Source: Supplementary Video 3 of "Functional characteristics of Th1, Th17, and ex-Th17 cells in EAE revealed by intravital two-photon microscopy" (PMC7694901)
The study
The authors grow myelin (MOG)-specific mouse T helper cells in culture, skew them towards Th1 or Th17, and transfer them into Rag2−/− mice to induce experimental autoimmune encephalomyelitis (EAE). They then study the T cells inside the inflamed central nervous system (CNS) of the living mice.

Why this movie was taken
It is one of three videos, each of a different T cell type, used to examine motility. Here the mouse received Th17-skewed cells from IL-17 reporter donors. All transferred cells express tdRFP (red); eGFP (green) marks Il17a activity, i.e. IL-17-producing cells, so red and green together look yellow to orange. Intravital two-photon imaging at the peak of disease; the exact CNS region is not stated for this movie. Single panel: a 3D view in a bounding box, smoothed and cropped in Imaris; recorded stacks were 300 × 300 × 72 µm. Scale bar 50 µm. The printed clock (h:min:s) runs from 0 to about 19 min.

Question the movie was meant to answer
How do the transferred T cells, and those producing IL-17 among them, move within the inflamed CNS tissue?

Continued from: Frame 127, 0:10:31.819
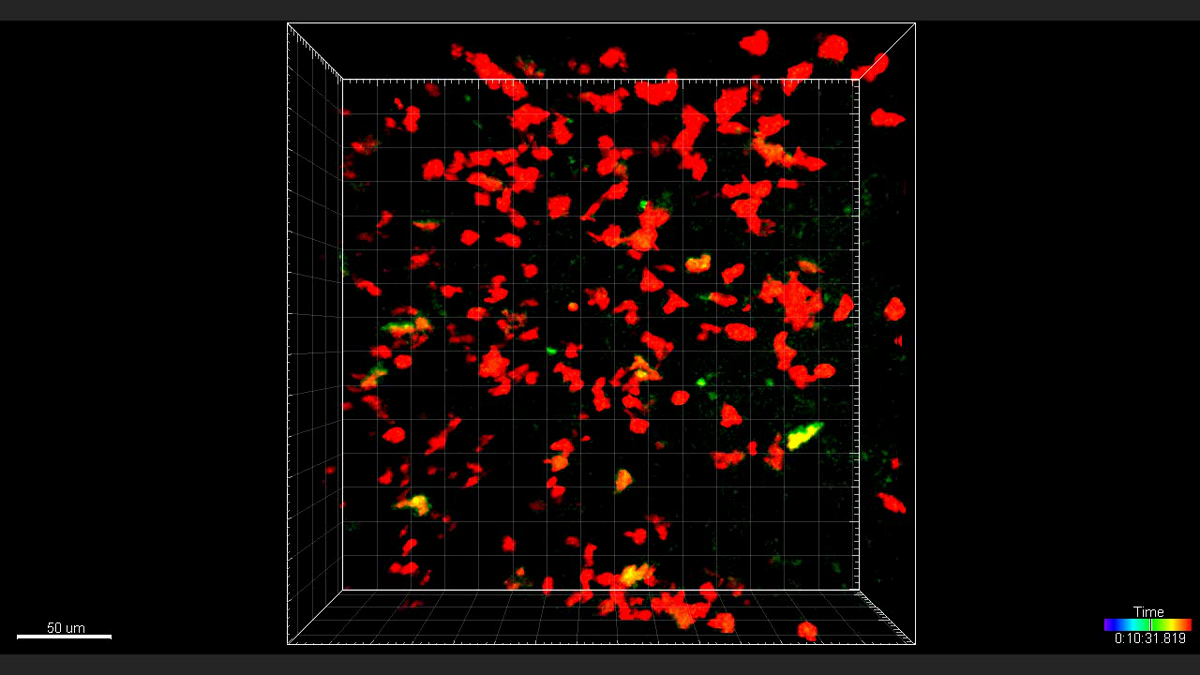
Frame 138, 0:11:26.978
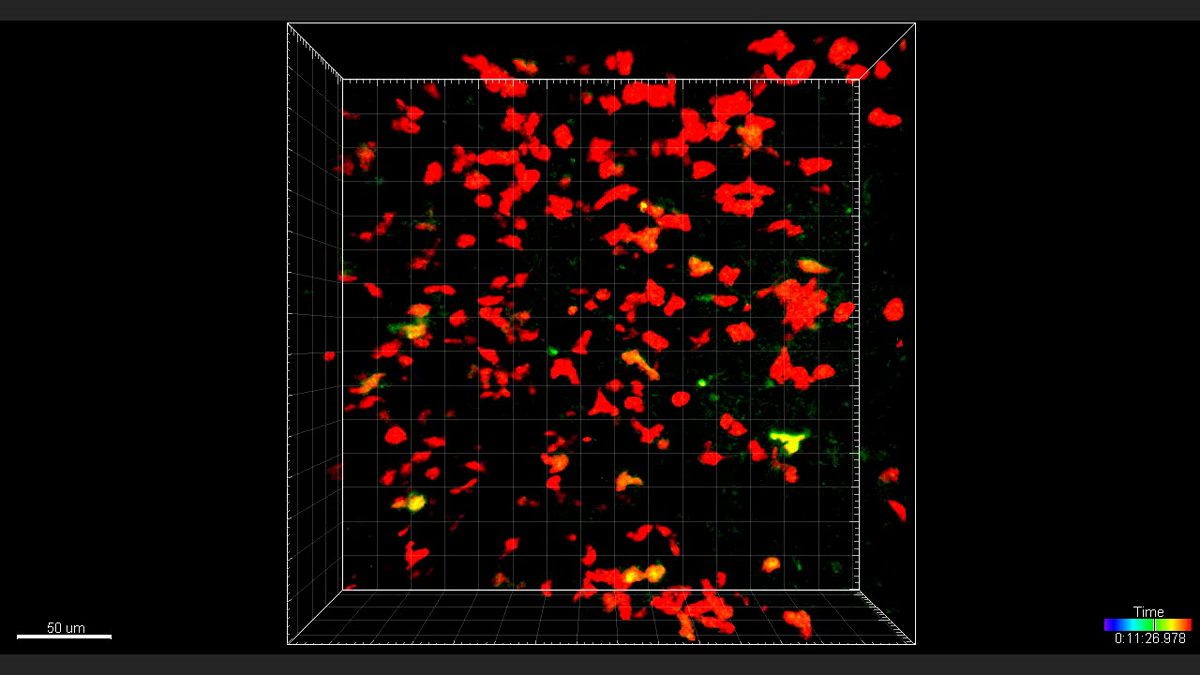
The brightest IL-17 producer loses its single-axis polarity after two steps. Its inner end gains roughly 9 µm and its outer end draws in by about 7 µm, moving its centre about 7 µm, but the rod becomes a T with a side arm. It is probably growing a competing actin-rich front to test a new direction, as it did before its last committed run.

A branched central cell does the reverse, stretching into a rod of about 20 µm, while the lower-left one stays parked. Near the bottom, one eGFP-positive body resolves into two, more likely neighbours separating than division. Another appears nearby, too quickly for new Il17a induction, so it probably crawled into view. The gathering at the bottom of the volume keeps filling with tdRFP-positive cells.

A tdRFP-only cell reaches the volume's edge where an IL-17 producer left earlier, after travelling about 83 µm since the start at roughly 7 µm per minute with few pauses. A cell without visible eGFP can therefore be as fast and as directed as the brightest IL-17 producer.

The dense group near the margin persists. Above it, a joined tdRFP-positive mass rearranges into a ring around a dark gap, perhaps cells circling an unlabelled cell or small vessel. In the upper centre, the clump beside the fixed speck breaks apart, so that contact was brief.

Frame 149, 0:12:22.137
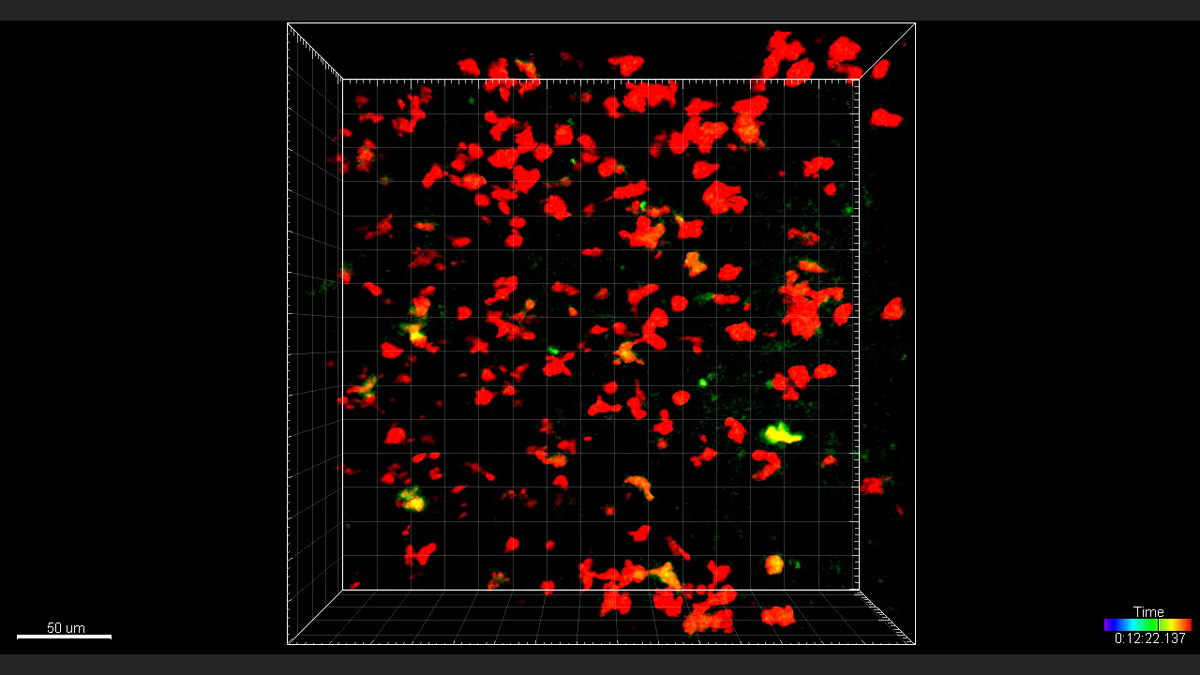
The brightest IL-17 producer resolves its T shape by withdrawing the side arm and thickening into a tapered body. Its centre shifts only about 5 µm in the minute, still roughly inward, so the arm was probably a losing actin-rich front rather than a new direction.

The branched central cell, stretched into a rod last time, pulls in its long end while its broad end stays nearly in place, leaving a compact, spiky cell. That is mostly rear retraction. A cell below it elongates and curves, while the lower-left one reshapes in place.

The gathering at the bottom of the volume is now crowded, with about 2.4 times the tdRFP-positive area it had at 8:36, and it includes some eGFP-positive cells. Total tdRFP-positive area in the volume has grown only about a tenth since then, so this is local crowding rather than a general brightening. The tdRFP-positive ring closes into a notched mass shifted inward by roughly 10 µm, which weakens my suggestion of cells circling a small vessel. The dense group near the margin loosens and grows lobes but persists, whereas the mass below it separates. In the upper centre, one eGFP speck holds its place as its overlap with tdRFP is lost, again pointing to a passing T cell.

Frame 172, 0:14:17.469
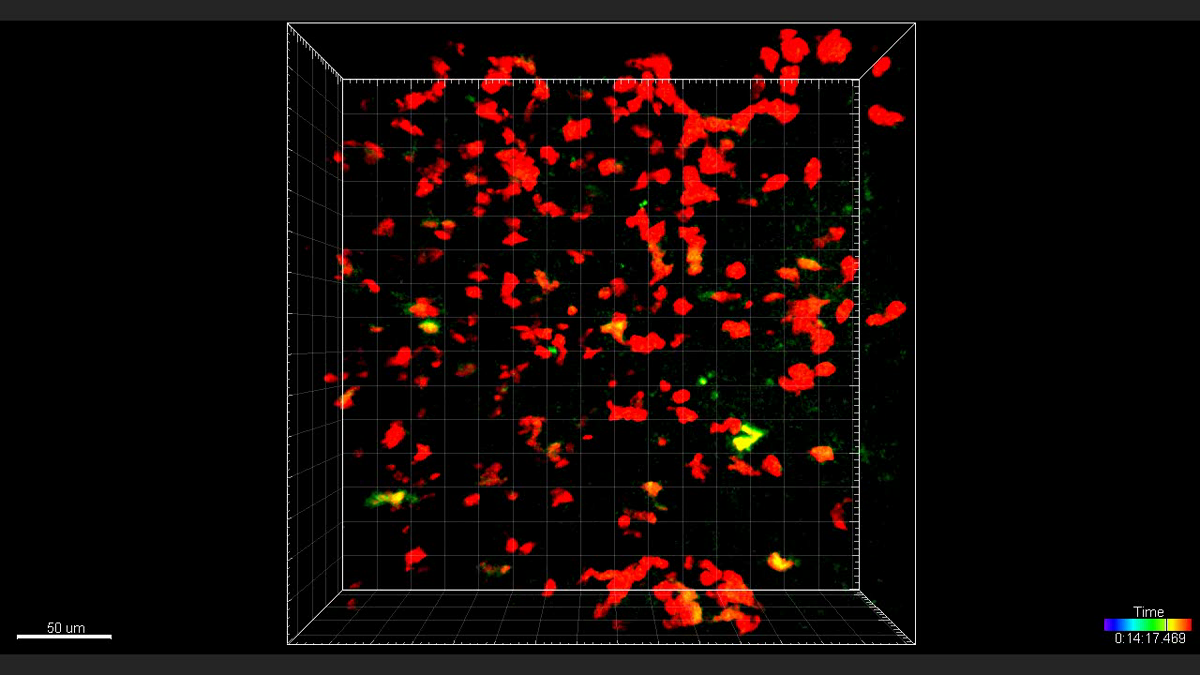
The IL-17 producers are largely back on the move. The brightest one advances roughly 9 µm inward by 13:22 and a similar distance by 14:17. It ends as a fork, with two arms pointing inward and the upper one beside a tdRFP-positive cell. Its actin-rich front has probably split around an obstacle, while overall polarity is kept. The lower-left cell, parked for several minutes, stretches to about 25 µm and shifts roughly 10 µm toward the margin, so its pause was reversible. The spiky central cell crawls about 13 µm, while a rounded one near the bottom barely shifts.

In the upper centre, two parallel rods are probably pairs, because at 13:22 each appears as a tdRFP-only cell touching a weakly eGFP-positive one. Above them, the notched mass breaks up and T cells join into a branching file, perhaps sharing a tissue path. The dense group near the margin narrows and loosens but persists, so membership probably turns over.

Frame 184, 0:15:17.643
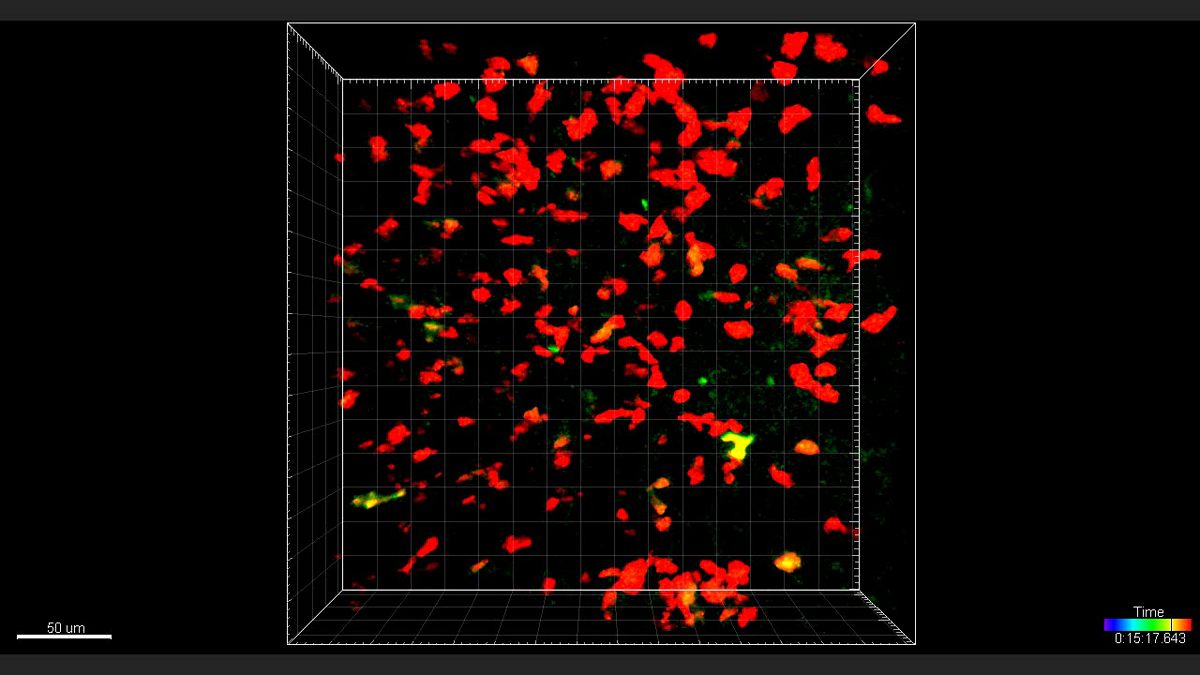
The IL-17 producers keep advancing, and two now show opposite stages of polarity. The brightest one trades its fork for a broad, three-pointed body shifted about 6 µm inward and sideways in the minute. It still touches tdRFP-only cells that now form a chain along its edge. Its competing fronts remain unresolved, so deflection by neighbours is possible but unproven. The lower-left cell, by contrast, continues toward the margin by roughly 7–8 µm with a broad leading end and thin trailing tail, the expected actin-rich front and uropod. The rounded cell near the bottom moves only about 5 µm.

A tdRFP-only cell beside the dense group, rounded and still for at least the first 11 minutes, has stretched and now starts to shift by several micrometres. Even a long arrest can end, which favours a T cell there over a laden phagocyte.

In the upper centre, one parallel rod separates into several cells, supporting contact between crawling T cells, while the other stays joined. The branching file also loses its outer arm, so any shared path is not a stable, cell-filled structure. The dense group near the margin spreads its lobes but persists.

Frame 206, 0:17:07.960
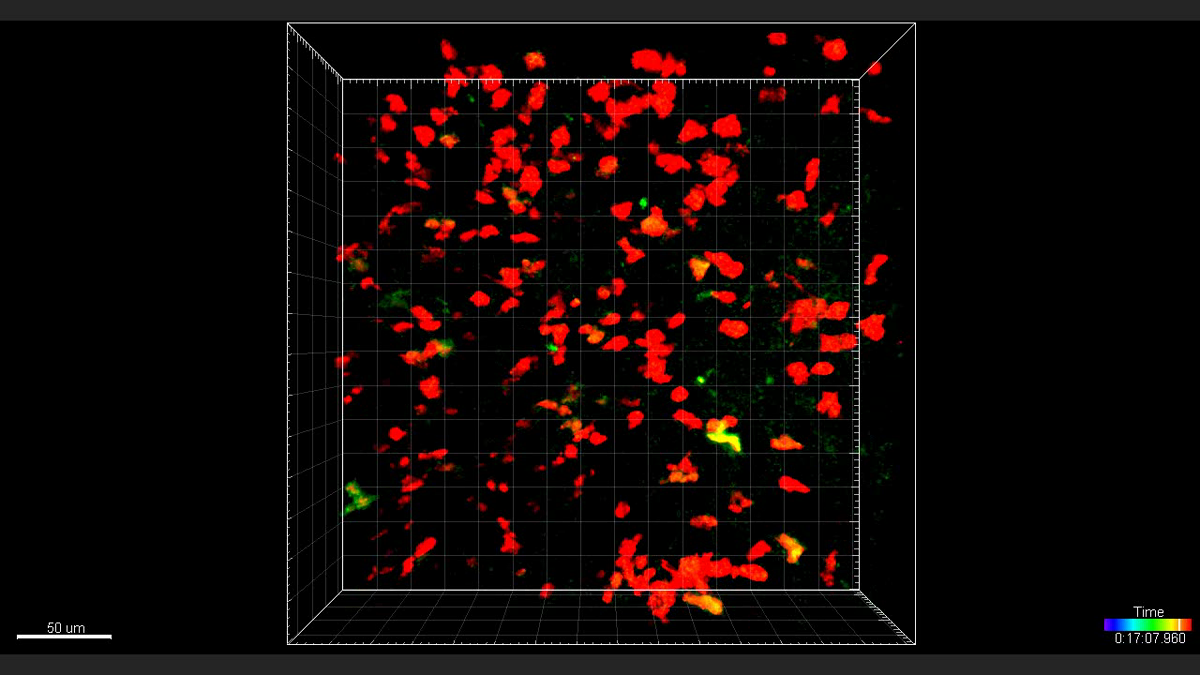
The brightest IL-17 producer settles its competing fronts. Its three-pointed body becomes an L by 16:13, then a bent rod by 17:08, with its centre about 9 µm further along and its forward end still against tdRFP-only cells. Continued progress despite that contact suggests the neighbours deflect it at most, rather than arresting it.

The lower-left cell draws its long trailing tail in by roughly 15 µm while its front gains only a few. This is mostly rear retraction, probably myosin-driven. It now sits dimmer and ragged at the volume's edge, so it may be leaving. The rounded cell near the bottom holds until 16:13, then stretches and shifts about 7 µm: another reversible pause.

In the upper centre, the remaining joined pair separates into a weakly eGFP-positive cell and a tdRFP-only one, so their contact probably lasted only minutes. The branching file fragments further. The dense group near the margin persists, even as cells just below it separate, again marking it as a longer-lived gathering site.

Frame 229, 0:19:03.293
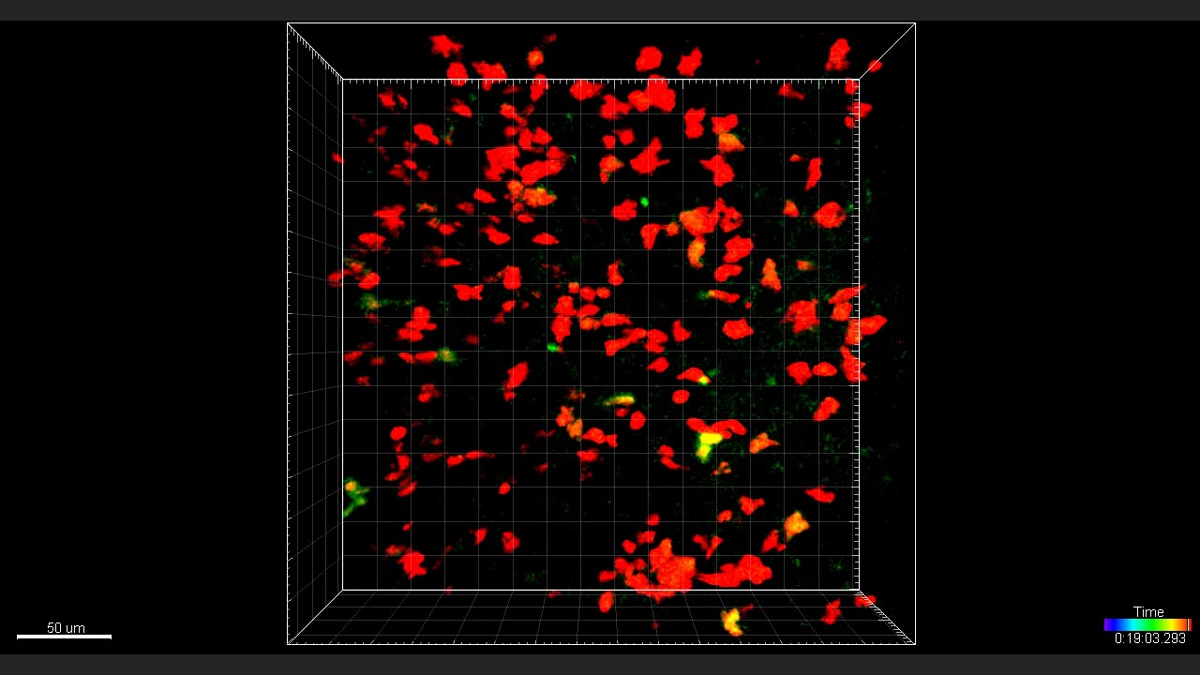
The IL-17 producers are still crawling as the movie ends. The brightest one reorganises its polarity again: it compacts by 18:08, then extends a new arm at an angle to its former axis, while its centre moves about 9 µm net. It stays beside tdRFP-only cells throughout, so contact has slowed or steered it at most. The lower-left cell only reshapes at the volume's edge, so the exit I suggested has not happened. Two cells with eGFP near the bottom each shift roughly 14 µm.

A faint eGFP-positive object below centre becomes a clear 15 µm rod, probably a cell entering the imaged depth rather than inducing Il17a. One fixed speck loses its tdRFP overlap while another gains it, again fitting passing T cells.

The dense group near the margin sheds neighbours but keeps a core, with a little over half the tdRFP-positive area it had around 12:22. The gathering at the bottom stays crowded. The touching tdRFP-only pair has held nearly the same place from first to last volume. Overall, cells show stop-and-go motility with mostly brief contacts, and IL-17 producers can both crawl and pause; whether they differ in average speed would need many cells tracked.

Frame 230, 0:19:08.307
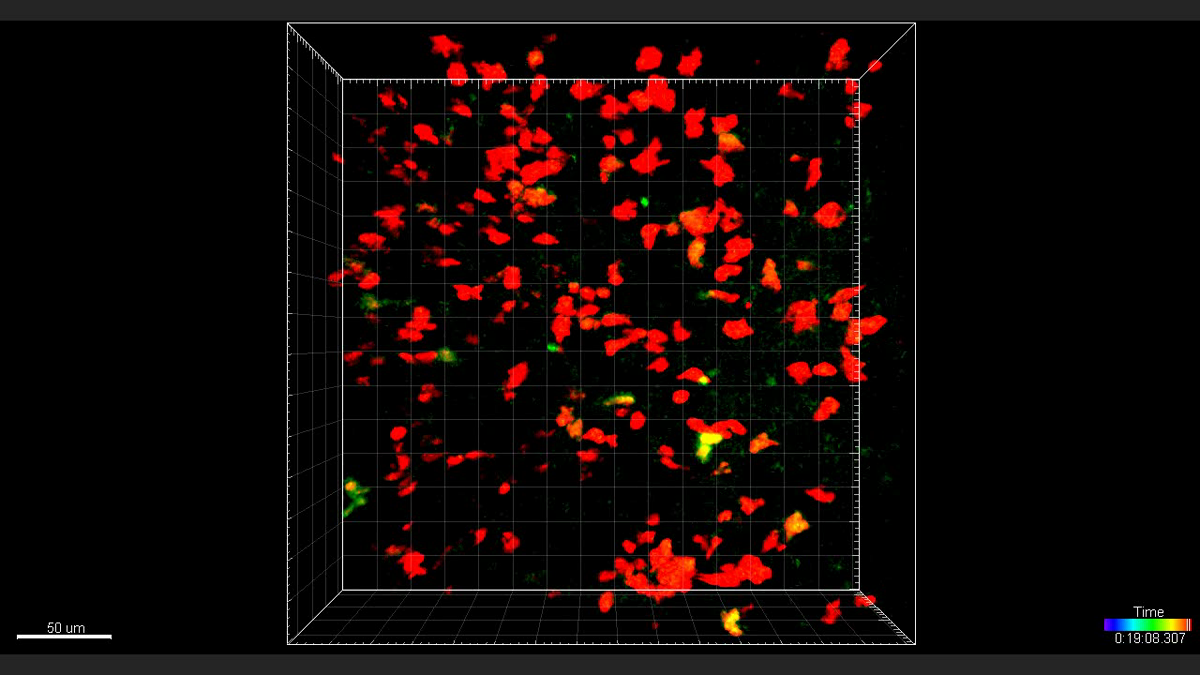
The T cells show no visible change over these last five seconds: the brightest IL-17 producer keeps its bent shape against its tdRFP-only neighbours, and the dense group near the margin keeps its outline. At the pace seen earlier, several micrometres per minute, a cell would crawl less than about a micrometre in this time. However, even the faint eGFP speckle is identical, so this is the same recorded volume shown again and says nothing about whether the cells have paused.

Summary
Transferred, myelin-specific T cells have infiltrated the inflamed CNS, where they crawl between pauses and touch one another briefly. In the amoeboid crawling known for T cells, an actin-rich front advances and myosin retracts the rear. Shapes here fit that, though neither protein is labelled. Only a minority carry clear eGFP, so few show Il17a activity.

The brightest IL-17 producer lies against a cluster at 0:00 and is detached by about 2:55, although its identity is uncertain around 1:55. It reorients until about 6:41, becomes a rod by 7:41, and advances inward in steps until 14:17. It then continues beside tdRFP-only cells to 19:03. Another eGFP-positive cell, near the lower left, is parked for several minutes before crawling toward the margin by 14:17. A tdRFP-only cell crawls steadily to the margin and leaves by about 12:22.

Many T-cell gatherings dissolve within minutes. The dense group near the margin forms at about 5:46 and exchanges members, shrinking late. eGFP speckle rises three- to fourfold between 6:41 and 7:41, so cells' eGFP brightness is a poor measure of Il17a induction.

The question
The transferred T cells move unevenly: many crawl, stop, reshape and move again, while some barely shift. IL-17 producers do the same. From 4:46 to 19:03 the brightest one ends nearly 90 µm away in projection, along a path of about 106 µm, or roughly 7 µm/min. Its one-minute steps range from about 2 to 12 µm. A new volume is recorded only every 57 seconds or so, so shorter pauses are missed. The tdRFP-only cell that leaves at the margin covers about 83 µm in 11.5 minutes, also 7 µm/min or slightly more, so high speed does not require visible Il17a activity. Both are fast examples: in spinal meninges at peak EAE, Th17 cells averaged 3.7 µm/min and about 20% were stationary [PMC6813462]. The companion Th1 video looks stiller, with tdRFP-positive areas in successive volumes overlapping by 0.71 against 0.43 here. These are single recordings of different density, so this is not a measured difference between cell types.

The movie answers the question partly. It shows that active Il17a is compatible with crawling and pausing. It cannot show whether IL-17 producers differ in average speed, which needs three-dimensional tracking of many cells across mice.

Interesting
First, about twenty spots stay tdRFP-positive in over 80% of volumes and hold about a tenth of the tdRFP-positive area. One is a touching pair near the margin that barely moves in 19 minutes. They may be T cells arrested by antigen, or phagocytes that swallowed tdRFP. At least one rounded, still body later stretches and moves off, favouring an arrested T cell there. In spinal cord tissue, about 35% of myelin-specific T cells were tethered, and blocking MHC class II reduced this [PMC5116921]. I am confident of the stillness, not the cause. Labelling phagocytes, adding a calcium reporter and blocking MHC class II would separate these.

Second, a tdRFP-rich gathering grows near the bottom edge: its tdRFP-positive area rises about 2.4-fold, mostly between 9:31 and 12:22, then levels off. It could reflect local chemokine, antigen or vessel entry. Growth is clear; recruitment is a guess, since cells may drift in from outside the volume. A larger field, vessel dye and chemokine-receptor blockade would test it.

Third, the brightest IL-17 producer keeps a mainly inward course from 4:46 despite repeated reshaping, while an IL-17 producer and a tdRFP-only cell leave at the same stretch of margin. They may follow cues or tissue tracks, but so few cells could do so by chance. Tracking many cells with labelled vessels and matrix, and comparing their turning with random walks, would test this.

